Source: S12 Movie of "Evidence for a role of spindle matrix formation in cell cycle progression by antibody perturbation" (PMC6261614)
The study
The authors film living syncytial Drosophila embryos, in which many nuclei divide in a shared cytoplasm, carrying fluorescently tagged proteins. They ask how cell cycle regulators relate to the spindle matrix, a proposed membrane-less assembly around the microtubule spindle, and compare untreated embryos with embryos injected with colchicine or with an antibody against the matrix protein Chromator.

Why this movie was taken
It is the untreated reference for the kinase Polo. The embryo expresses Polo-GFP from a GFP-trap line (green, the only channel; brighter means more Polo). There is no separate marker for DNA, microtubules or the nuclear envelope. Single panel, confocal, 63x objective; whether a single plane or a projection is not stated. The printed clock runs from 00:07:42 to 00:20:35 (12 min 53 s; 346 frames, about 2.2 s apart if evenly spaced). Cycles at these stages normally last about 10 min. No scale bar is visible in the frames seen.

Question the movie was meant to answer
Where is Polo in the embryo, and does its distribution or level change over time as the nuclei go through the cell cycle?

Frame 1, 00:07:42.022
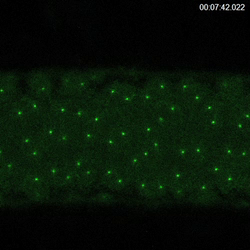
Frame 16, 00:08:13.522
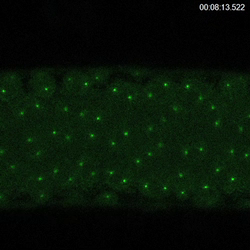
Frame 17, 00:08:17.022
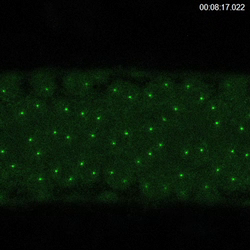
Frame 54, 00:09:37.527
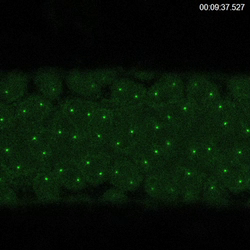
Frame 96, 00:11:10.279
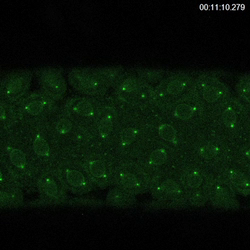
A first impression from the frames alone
A centrosome without a nucleus or spindle keeps its Polo and appears to double in step with the spindle poles. Seen: this centrosome starts at an ordinary pair distance from a partner. When nuclei become visible, the nucleus sits against the partner only, and this centrosome stays as one compact Polo point with no Polo-filled region through all of mitosis. Following the drift of the neighbouring midzones and poles from frame 257 to 296, its expected position matches a close doublet at 18:45. That doublet's spacing then roughly doubles between about 19:08 and 20:35, similar to some ordinary pairs. Known: free centrosomes in fly embryos can keep cycling when nuclear events are blocked. Inference: in an untreated embryo, Polo retention, splitting and early separation seem to need neither spindle attachment nor an adjacent nucleus. The free aster may also help hold its neighbours apart, since the gap persists. Weak point: the centrosome is hazy from about 17:38 to 18:43, so its identity across the gap rests on drift matching.

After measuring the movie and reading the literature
Stray centrosome keeps Polo and splits
In one untreated fly embryo, one centrosome that had no visible nucleus kept its Polo signal through mitosis and then split in two at mitotic exit, much as the centrosomes on spindles did, which fits what is already known of free centrosomes in flies.

Two limits come first. The movie has one channel and no depth series, so a nucleus below the layer cannot be excluded; and the detachment itself is not filmed. Everything concerns one centrosome: 1 of 13 sister pairs in 1 embryo.

Within these limits the first reader saw correctly. The centrosome is followed in all 262 frames up to telophase. It begins 15.0 px from a sister, an ordinary pair distance (12.5-18.1 px). When Polo fills the nuclei, nothing nuclear lies between the two: 25.5 against 66.7-81.0 in eleven other pairs and 42.4 in one edge pair. It has the least nuclear signal of 48 poles, though slight haze around it at anaphase equals that of the lowest attached pole. Its Polo stays in the range of attached poles.

The reader's weak point was the blur before frame 296. I tested it: predicting each pole from its neighbours finds the right doublet in 22 of 22 cases, and the free one misses by 0.8 px with the next candidate 19.2 px away. Tracking through the blur agrees in both directions. The doublet opens from 3.2 to 8.0 px at 0.113 px per frame, against 0.094-0.202 for 19 attached doublets. That is third slowest of 20, within range. The spot already elongates at frames 256-262, as other poles do. Exact synchrony is unresolved.

The former partner nucleus forms a spindle with one clear pole, its other end near a neighbour's pole, then elongates and makes a midzone. This fits loss of one centrosome.

The interpretation is narrower than proposed. Such centrosomes already hold two centrioles (established knowledge), so splitting shows separation, not duplication away from a nucleus. The idea that the free aster spaces its neighbours gained no support: distances are ordinary (ranks 4-11 of 17), and there is no comparison without it. The cause of detachment is untested.

None of five other movies repeats the event. The antibody-arrested Polo-GFP movie shows one aster with no visible nucleus, unsplit in the sampled frames. The source text passages, Fig 7 and S2 and S3 Figs show only centrosomes paired on nuclei. The nearest paper opened reports single centrosomes detaching from prophase nuclei when Polo is reduced and says free centrosomes can duplicate independently; gnu embryos duplicate centrosomes without nuclear division. What remains is a spontaneous, internally controlled single example of a known behaviour.

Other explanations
1. Top pole of an upright spindle, or nucleus out of plane: about 0.09. For: no z-stack; slight haze at frames 200-230, about equal to the lowest attached pole. Against: lowest nuclear signal of 48 poles; the partner spindle lacks one pole; no midzone seen at its place.
2. Doublet comes from another pole: now about 0.01. Against: 22 of 22 leave-one-out matches and forward and backward tracking agree.
3. Non-centrosomal Polo particle: about 0.01. Against: sister at normal distance, normal signal, becomes a separating doublet.
Causes of detachment, all untested: DNA damage and nuclear fallout (partner nucleus turns hazy, but keeps a centrosome and divides); lowered Polo function in the GFP-trap line (reduced Polo is known to detach centrosomes); chance.

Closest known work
PMC3154958 (opened) is nearest. Reduced maternal Polo detaches one centrosome from some prophase nuclei, sometimes still in prometaphase; in polo heterozygotes dislocated ones are recaptured; WT film showed none and control defects were under 1%. It also states that free centrosomes can detach from spindles or nuclei or duplicate independently (citing a 2010 review, not found). Same: one dislocated centrosome per nucleus. Differs: here an uninjected Polo-GFP trap embryo, not recaptured, followed through splitting.
PMC10911390 (opened): in gnu mutants centrosome maturation and duplication go on without nuclear division. Differs: mutant, explants, no Polo.
PMC7327525 (one passage opened): centrioles dissociated from non-dividing nuclei still duplicate, stochastically. Differs: cell-cycle oscillator suppressed.
PMC9156973 (abstract only): centrosomal Polo pulses generated by centrioles, so retention is expected. PMC317275 (abstract only): spindle assembly away from centrosomes in spermatocytes.
Left as new: one spontaneous case with attached poles as controls in the same cytoplasm, measured for Polo level and separation rate.

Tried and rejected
Repeated frames: none. Wrong-neighbour identity: rejected by leave-one-out and two-way tracking, with one backward failure among the attached controls, track 29. Loss of Polo: not seen. Slow splitting as a real effect: 2 of 19 attached doublets are slower. Second free centrosome near the upper edge (track 7): not accepted, nuclear signal 59.0 is nearby and nuclei tilt there. Wider spacing around the free aster: not found. Automatic pairing of all spots gave noise pairs; only doublets matched to tracks were used, excluding badly tracked 18 and missing 9.

